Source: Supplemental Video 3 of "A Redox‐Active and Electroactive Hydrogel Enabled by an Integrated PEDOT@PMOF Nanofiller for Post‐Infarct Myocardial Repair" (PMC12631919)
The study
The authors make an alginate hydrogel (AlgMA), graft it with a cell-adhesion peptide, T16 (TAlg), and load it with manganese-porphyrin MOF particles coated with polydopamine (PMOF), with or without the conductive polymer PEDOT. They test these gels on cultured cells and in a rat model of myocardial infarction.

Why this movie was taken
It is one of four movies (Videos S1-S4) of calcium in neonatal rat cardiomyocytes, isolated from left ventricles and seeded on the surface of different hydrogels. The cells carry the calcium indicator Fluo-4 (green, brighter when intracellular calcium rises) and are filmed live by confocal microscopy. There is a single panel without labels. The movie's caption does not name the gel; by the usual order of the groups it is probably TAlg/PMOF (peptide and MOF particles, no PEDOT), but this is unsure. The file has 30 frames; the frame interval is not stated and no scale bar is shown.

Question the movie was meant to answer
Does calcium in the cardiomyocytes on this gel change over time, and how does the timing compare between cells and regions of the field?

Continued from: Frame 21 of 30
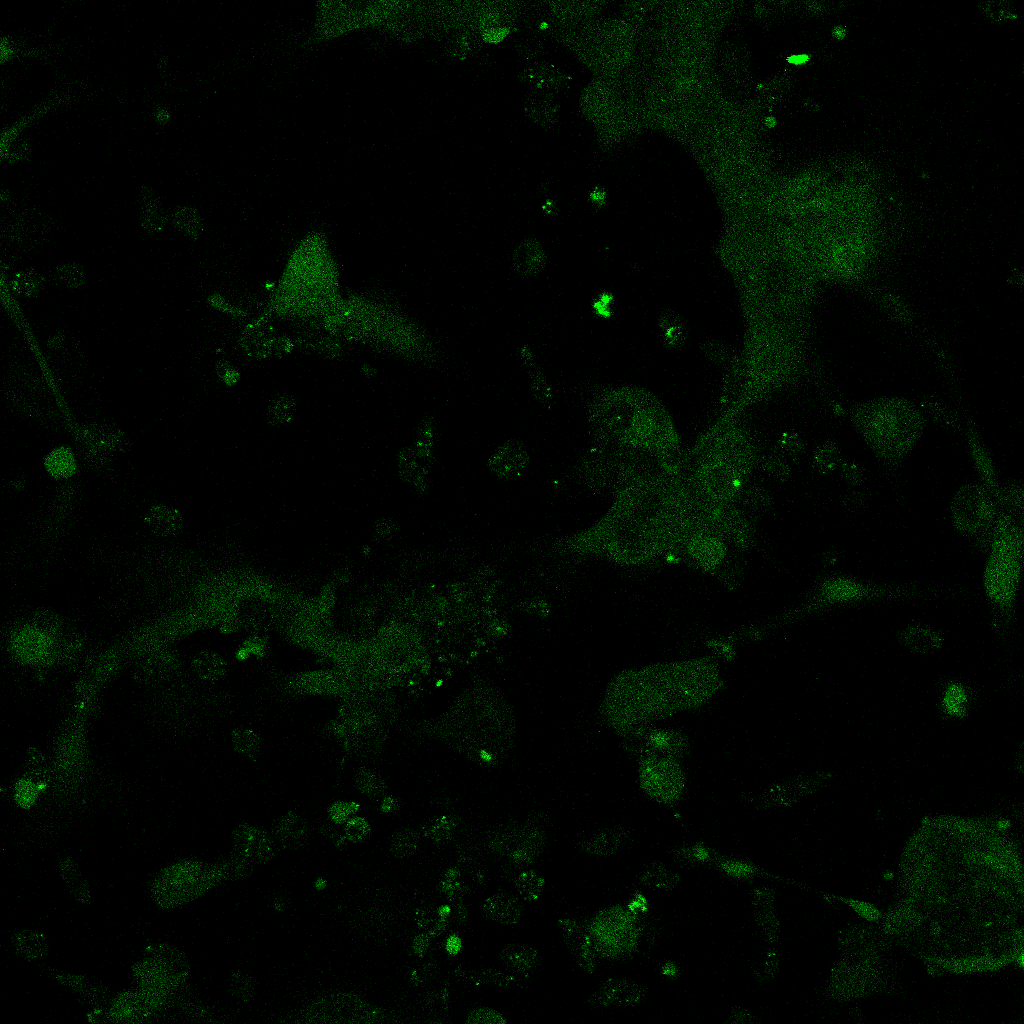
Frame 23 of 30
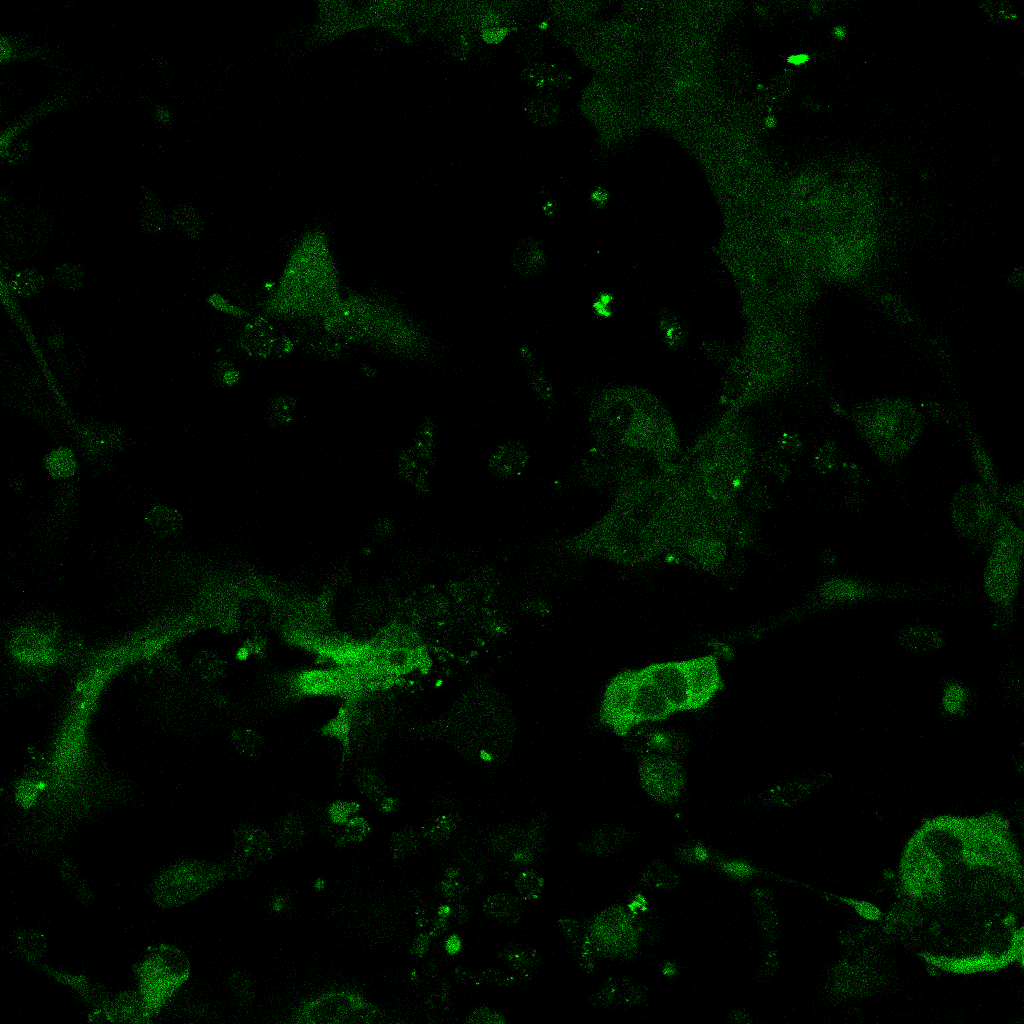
The culture appears to begin a seventh calcium transient after its longest pause yet, roughly five to six frames. Calcium drifted lower through frame 22. Fluo-4 has now surged in the blocky cell, the large lower-right cell, the bottom cells and a small spiky cell below the strand, while the sheet and isolated pair stay dim. These rises reach full strength, unlike the weak ones at frame 19.

Within the strand, the arch brightens only slightly, but both descending ends rise strongly below a similar level. A downward scan overtaken by a beat explains this better than two separate starting points, and predicts a sheet rise next. The long gap suggests slowing pacemaker activity or a missed beat.

The blocky cell's paired dark ovals barely change while the cytoplasm around them rises more than threefold. They held the same level through the frame 13 beat and the frame after it, whereas nuclei would be expected to fill late. They are therefore more probably silent bodies lying over or under the active cell, visible only when it is bright. The rounded cells beneath it stay silent.

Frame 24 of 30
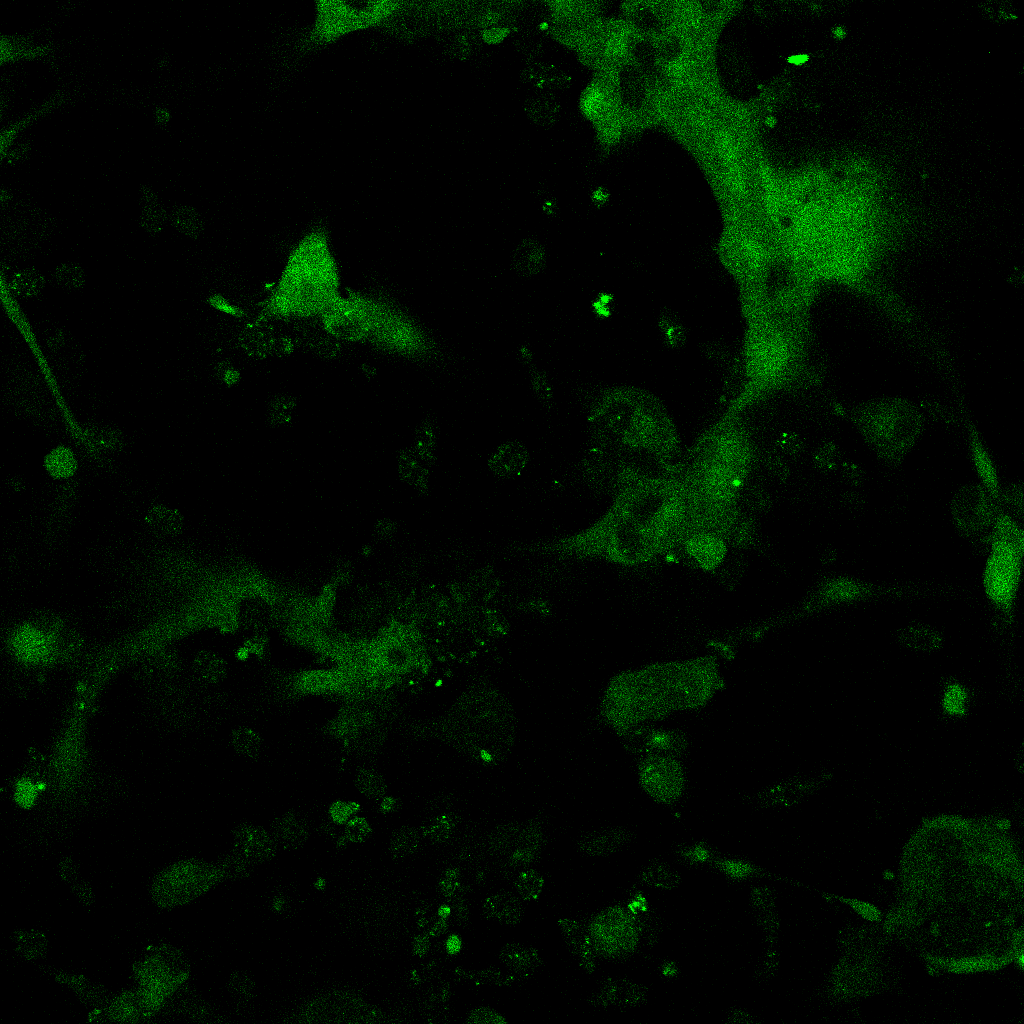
The seventh transient now reaches the sheet, as a shared beat predicted, so the long pause did not leave the upper culture uncoupled or unable to respond. Fluo-4 surges through the upper arm, side patch, isolated pair and right-hand spindle cells, and less in the lobe. The blocky cell, the large lower-right cell and the strand's descending ends have meanwhile fallen, while the strand's arch rises a little. A slow downward scan would catch the sheet soon after the beat and lower cells well into clearance, though a short conduction delay could be hidden within it.

The side patch outshines the arm as the sheet surges, but by no more than at rest, and its rise relative to rest is no larger. Thicker cells or more dye therefore explain its brightness better than a larger release.

Dark spaces reappear in the arm and lobe. Those in the blocky cell blend in because its cytoplasm has fallen to their level, not because they have filled, which again fits silent bodies. Beside the lobe's dark pair, however, another oval already outshines the recovering cytoplasm, as a nucleus clearing calcium more slowly would. The triangular cell remains silent.

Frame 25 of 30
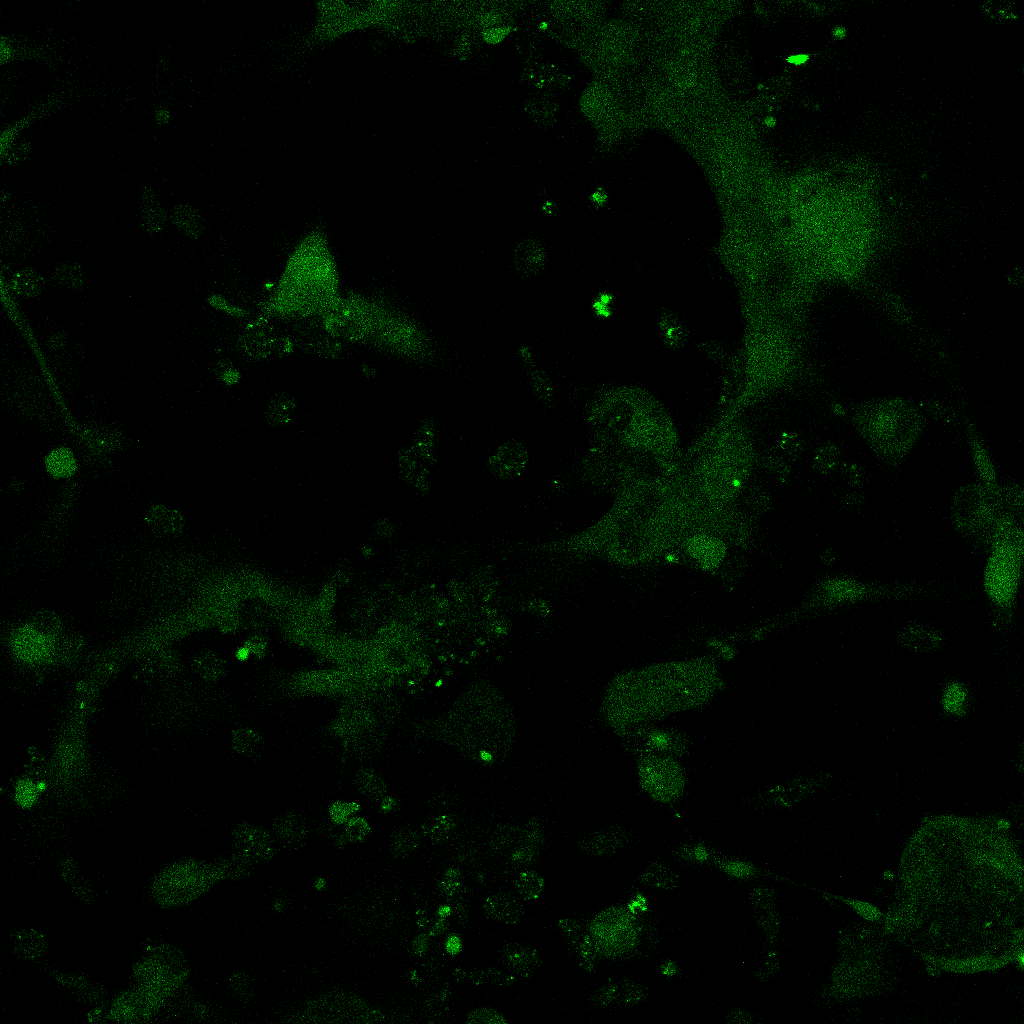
The sheet is clearing its seventh transient, and the long pause before it has not visibly slowed recovery. Fluo-4 falls steeply through the upper arm and the process bridging toward the right-hand spindle cells, and less in the lobe, the isolated pair and the strand's arch. Most of the released calcium is thus removed within one frame, probably by SERCA and the sodium-calcium exchanger. The blocky cell, already largely recovered by frame 24, changes little more, and neither the large lower-right cell nor the bottom cells surge, so no early beat follows here.

The side patch dims but remains brightest. Its central, nucleus-like oval holds most of the excess, while the cytoplasm around it clears nearly as fast as the arm.

Most dark spaces in the arm, lobe and strand become hard to see as the bright cytoplasm around them falls, without filling themselves. One small spot in the patch stays dark at every stage, so it may be a vacuole or another dye-excluding body. The triangular cell does not share the fall.

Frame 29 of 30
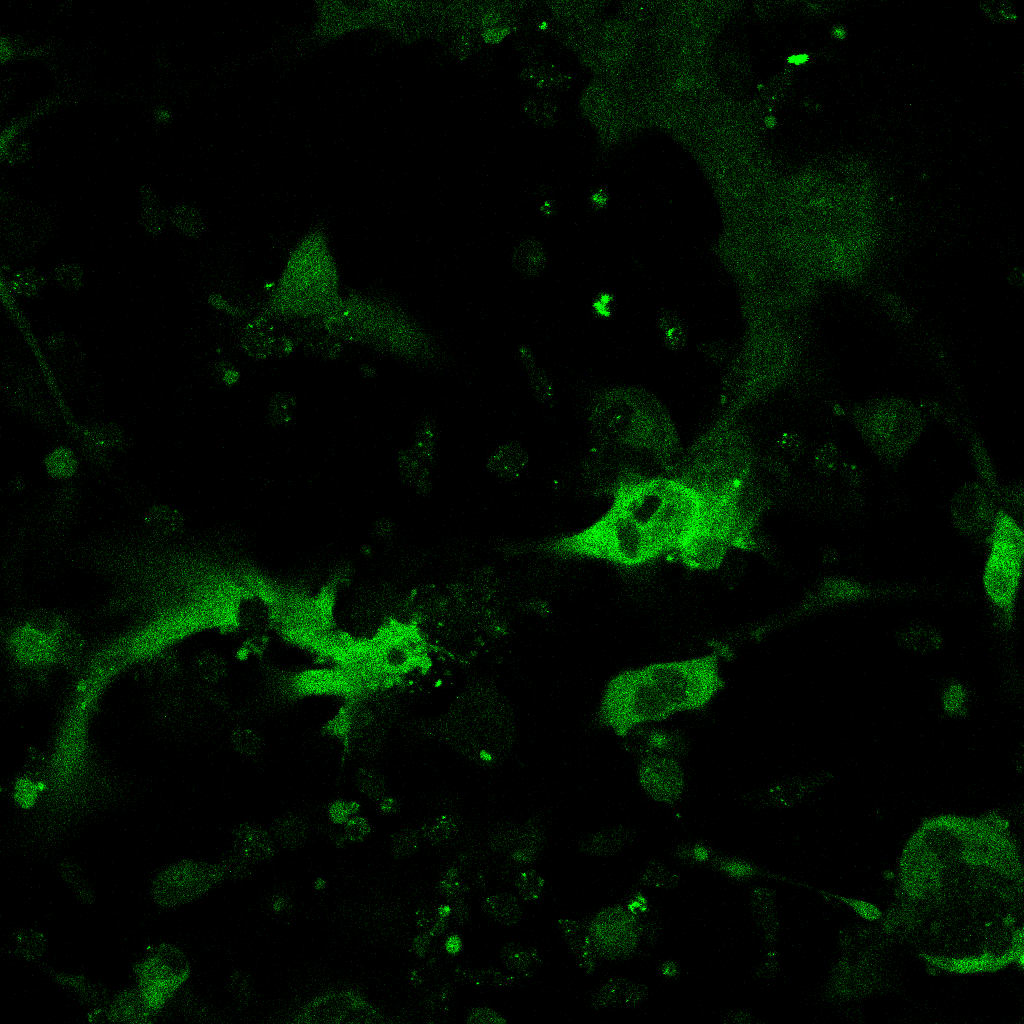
The culture fires an eighth calcium transient after clearing slowly to its lowest level through frame 28. Fluo-4 surges in the strand, the blocky cell, the lower half of the lobe and the lower right-hand spindle cell, while the upper sheet and isolated pair stay dim. The onset cuts almost level through the connected lobe and lies at a similar height in the spindle cell. That strongly favours one shared beat overtaking a downward scan, so the upper sheet should rise next. The large lower-right and bottom cells rise less, as expected if sampled later in decay.

This pause again lasts nearly six frames, which makes a slowing pacemaker likelier than the single missed beat I suggested at frame 23. Release remains strong, so the calcium stores probably refill well between beats.

The lobe separates two kinds of dark area. Its paired dark ovals follow only a small fraction of the rise, as in earlier beats, and are probably silent bodies or vacuoles. A third, fainter oval and the rounded body at the lobe's edge are also dim at this onset, but both outlasted the cytoplasm after earlier beats, so delayed, nucleus-like calcium entry fits them better. The triangular cell and the speckled cells beside the strand remain silent.

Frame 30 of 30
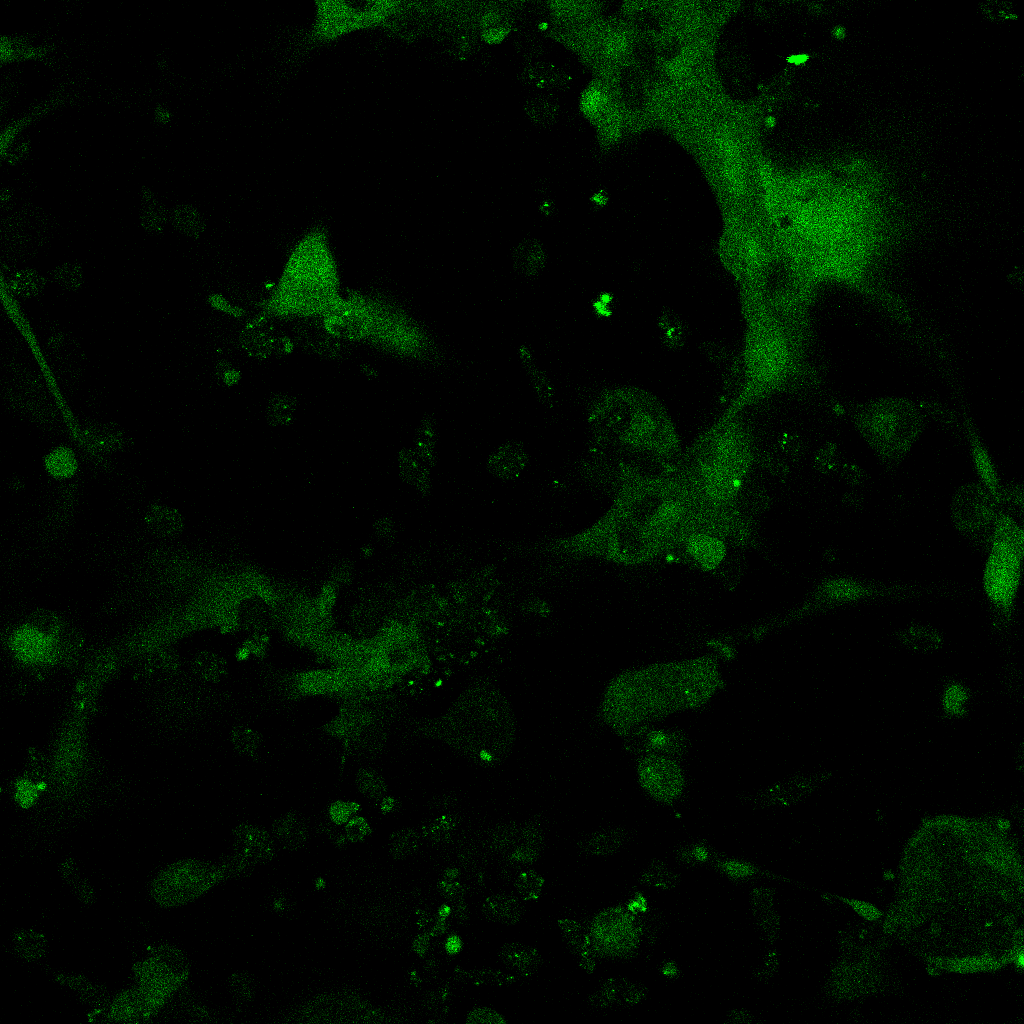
The eighth transient now appears in the upper sheet, as a shared beat predicted, so the sharp onset line at frame 29 marked where the scan was when the culture fired, not a conduction barrier. Fluo-4 rises through the arm, side patch, isolated pair and upper right-hand spindle cell. The lower lobe, strand, blocky cell and large lower-right cell, caught near onset, have largely cleared. The lobe's upper half, dark at frame 29, now slightly outshines the lower, mainly through a broad, nucleus-like oval.

The blocky cell's dark ovals blend in because its cytoplasm has fallen to meet them; they did not fill. The lobe's third oval has done the reverse, dim at onset and now more than twice as bright as its cytoplasm, as a lagging nucleus would be. The rounded body at the lobe's lower edge also keeps its signal while its neighbours recover, so it takes part in the beat but clears late.

Across the movie, the active cells fired eight largely shared transients, one early, with pauses lengthening from about three to nearly six frames. The pacemaker probably slowed, perhaps from imaging stress or cooling. Weak rises at frames 15 and 19 stayed mainly in the lower cells. The triangular and most rounded cells never joined, so synchrony is broad but incomplete.

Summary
Neonatal rat ventricular cells on this gel run repeated calcium cycles. In such cells, depolarisation normally admits calcium through L-type channels, triggers sarcoplasmic reticulum release and spreads through gap junctions; SERCA and the sodium-calcium exchanger then clear it. Only the Fluo-4 signal is seen here, not contraction or voltage.

The sheet, strand, blocky cell, large lower-right cell, spindle cells and isolated pair showed eight largely shared transients, at frames 1-2, 4-5, 8, 9-10, 13-14, 17-18, 23-24 and 29-30. Most calcium fell within one frame of the peak, followed by a slow tail, with the sheet resting at frame 21. The spacings, reading scan height as time, were about 3.0, 3.5, 1.6, 3.8, 4.4, 5.7 and 5.8 frames. The fourth beat came early, yet the culture recovered. The later lengthening probably means the pacemaker slowed, although imaging stress, cooling or missed beats could contribute. Release stayed strong. The triangular cell and most rounded or speckled cells never joined; they are probably non-myocytes, uncoupled or dying.

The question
The movie answers partly. Calcium clearly changes over time: compare rest at frame 21 with transients at frames 8, 14 and 30. Activity is broadly shared but incomplete. Lower cells often brighten one frame before the sheet (4-5, 13-14, 23-24), but the nearly level onset lies high at frame 8 and mid-field at frame 29. A moving onset fits a shared beat overtaking a slow downward scan better than a fixed conduction delay. Supplemental Video 4 of the same study shows the same level cut running straight across separate cells, which supports this. Real delays much shorter than a scan cannot be excluded, and neither rate nor wave origin can be measured without a frame interval. One movie, with uncertain gel identity, cannot show that the gel caused the synchrony.

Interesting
1. The isolated pair repeatedly fires with the sheet across apparently bare gel (frames 8, 14, 30). Out-of-focus processes are likelier than signalling through the gel. The shared timing is fairly sure, its route unknown. Connexin-43 and membrane staining in a z-stack, gap-junction block and cutting any bridge would test this.

2. Weak rises appear between beats. At frames 15 and 19 the large lower-right cell brightens, with smaller rises in the blocky and bottom-left cells, and no full sheet beat follows. One cell of the pair also lights at a single small site (frames 13, 17). Premature release in incompletely recovered or weakly coupled cells could explain these. I am fairly sure of the events and unsure of the cause. Fast line scans with voltage dye, and ryanodine-receptor block, would separate local release from action potentials.

3. Two kinds of dark oval appear as cells fire. The pairs in the lobe and blocky cell never fill; they only become hard to see when the cytoplasm dims (frames 13-14, 29-30), so they are probably overlapping silent bodies or vacuoles. Another lobe oval and one in the side patch start dim, then outshine the cytoplasm for about a frame (8-9, 29-30). They are probably nuclei, whose calcium lags and decays slowly in other ventricular myocytes (PMC6373492, PMC4405540). I am moderately confident. A nuclear dye and a nucleus-targeted calcium sensor would decide.

